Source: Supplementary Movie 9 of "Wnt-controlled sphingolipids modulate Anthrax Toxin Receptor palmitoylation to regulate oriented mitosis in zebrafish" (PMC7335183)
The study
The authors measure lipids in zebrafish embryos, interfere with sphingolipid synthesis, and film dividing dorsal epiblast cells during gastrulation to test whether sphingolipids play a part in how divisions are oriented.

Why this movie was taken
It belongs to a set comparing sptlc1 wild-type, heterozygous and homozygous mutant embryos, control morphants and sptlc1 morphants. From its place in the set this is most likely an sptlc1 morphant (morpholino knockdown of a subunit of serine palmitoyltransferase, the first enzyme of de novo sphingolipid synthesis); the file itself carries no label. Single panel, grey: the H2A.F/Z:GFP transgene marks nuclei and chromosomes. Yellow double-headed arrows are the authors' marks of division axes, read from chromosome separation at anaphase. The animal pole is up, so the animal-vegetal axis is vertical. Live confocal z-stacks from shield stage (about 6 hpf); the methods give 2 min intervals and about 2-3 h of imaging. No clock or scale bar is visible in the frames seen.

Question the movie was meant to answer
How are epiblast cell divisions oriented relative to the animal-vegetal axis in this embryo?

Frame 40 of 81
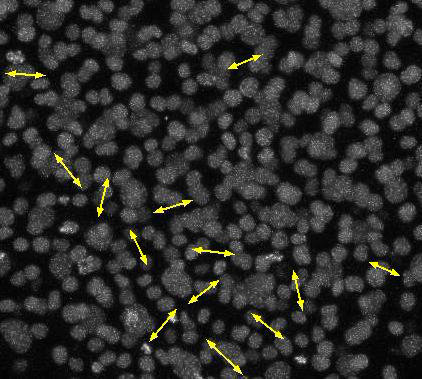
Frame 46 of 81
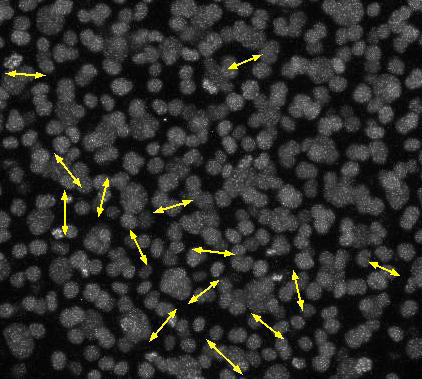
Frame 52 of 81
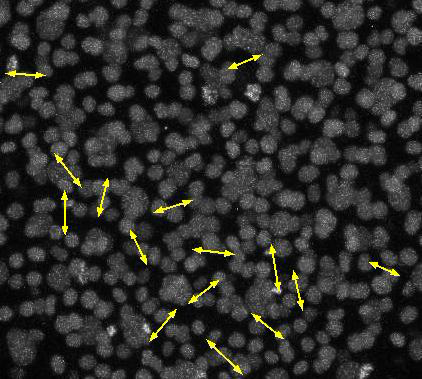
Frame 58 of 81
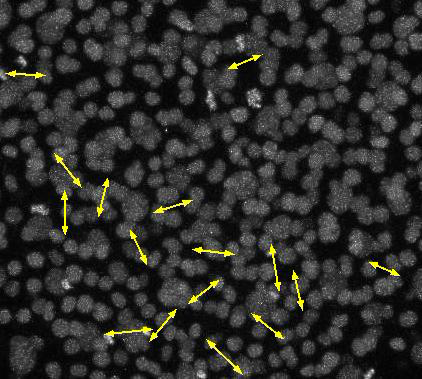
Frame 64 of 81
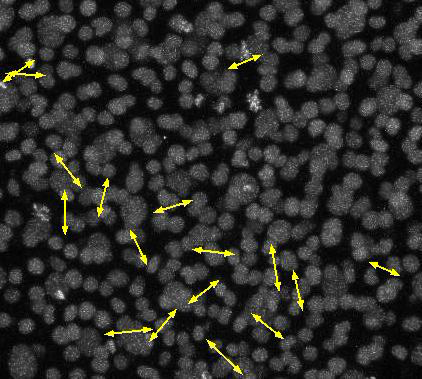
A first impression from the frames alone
One cell stays condensed for about 40 frames without a visible division, then shrinks to a compact bright chromatin body. Seen in frames: a speckled rosette appears around frames 35-37. It stays a loose cluster to about frame 42, becomes an irregular bright mass at frames 44-53, and by about frame 58 is one small, compact, bright body. That body can be followed to about frame 74-76, with no sister set visible in the sampled frames. Other legible mitoses here took about 18-22 frames, and separated chromosome sets usually dimmed within roughly 10-15 frames. The notes saw the cluster tighten (Note 7) but did not follow its fate. Inference: this may be mitotic arrest followed by pyknosis or extrusion, which would qualify the summary's view that mitosis is not prolonged and segregation is normal. A division along the viewing axis, with one daughter hidden, is the main alternative, as is a tracking swap between two cells.

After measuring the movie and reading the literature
Supposed dying cell looks like ordinary division
One cell suspected of getting stuck in division and dying instead enters division on a normal schedule, and its compact chromosomes later relax into a nucleus with no visible fragments, although its sister was never clearly seen.

What could not be tested comes first. The original z-stack is not available, so the sister chromosome set is not proven, and the brightness test for it was inconclusive. DNA amount cannot be read from these flat frames. All statements below concern one cell in one movie.

The first reader saw this cell condense, fail to divide for about forty frames and shrink to a bright body, and suggested mitotic arrest followed by death. Followed through every frame, it looks like a normal division seen from an awkward angle.

Chromatin speckles from about frame 34 and forms a rosette by 36-40. The 'irregular mass' of 43-52 is a plate seen near edge-on, partly overlapped by another nucleus; in frame 52 it is a vertical line. At 53-55 the line breaks up and a bright set moves quickly left, as an anaphase set leaving a vertical plate would. Faint specks on the other side in 55-56 may be its sister, but then disappear.

The fate of the compact body argues most strongly against death. The first reader followed it only to frame 76. It stays at 2.2-2.6 times the nuclear median through frame 70, then fades to 1.43 by 81, and its condensed area falls from about 52 pixels to none. A round nucleus with no visible fragments remains. Later decondensation to an interphase nucleus was the reader's own refutation criterion.

Timing is close to that of neighbours. Condensation to anaphase takes about 20 frames; four other cells, two here and two in the presumed control Movie 8, take about 19-23. Fading takes 21 frames, against 10-20 in 14 other sets of this movie. That makes it the slowest of 15, by one frame, which I report as a point against, though a small one.

The final nucleus has about median size and signal, so it does not distinguish a daughter from a cell that left mitosis without segregating. That rival keeps a small probability; one-sided movement speaks against it.

The paper's Fig. 4, Fig. 7 and Supplementary Fig. 6 plot in-plane angles, measured from x,y coordinates. It does not discuss this cell, and its main text has no match for apoptosis, death or arrest. Why the cell has no arrow is inference: a tilted axis cannot be measured in the plane.

Conclusion: the chromatin sequence is real; arrest and death are not supported; nothing new remains.

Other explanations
1. Exit from mitosis without segregation (slippage): also ends in decondensation. Neither the missing sister nor the final nucleus size and signal (near the population median) excludes it; the one-sided anaphase-like movement and normal entry time speak against it. About 0.06.
2. Arrest then pyknosis or extrusion: predicts lasting condensation, fragmentation or loss; the body decondensed and a nucleus was still present at frame 80-81. Later death cannot be tested, as the movie ends. About 0.03.
3. Swap between two cells: band continuous; only 53-56 is crowded. About 0.02.
4. Display artefact: under 0.01.

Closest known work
PMC7335183 (source, opened in passages): nearest; same movie and divisions, in-plane axis only, this cell not discussed. PMC3332010 (opened in passages): frog epithelial spindles stay in plane and tumble out of it after nocodazole plus latrunculin; different organism and treatment. PMC3102083 (opened in passages): zebrafish epiblast divisions and bridges; not timing or depth. PMC7429963 (search listing only): mitotic arrest in drug-treated HeLa cells. Nothing is left as new.

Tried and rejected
Automatic count of unpaired sets: arrows, edges and start times hide partners (one listed as unpaired in Movie 8 is paired and arrowed). First centroid following: sets A-D were captured by arrows and F mis-seeded; replaced by the blue channel. Track durations in a check mix plates and telophase sets and are shortened by arrow masking. Sister search by brightness inconclusive. My earlier statement that the final nucleus is small was withdrawn after measurement.

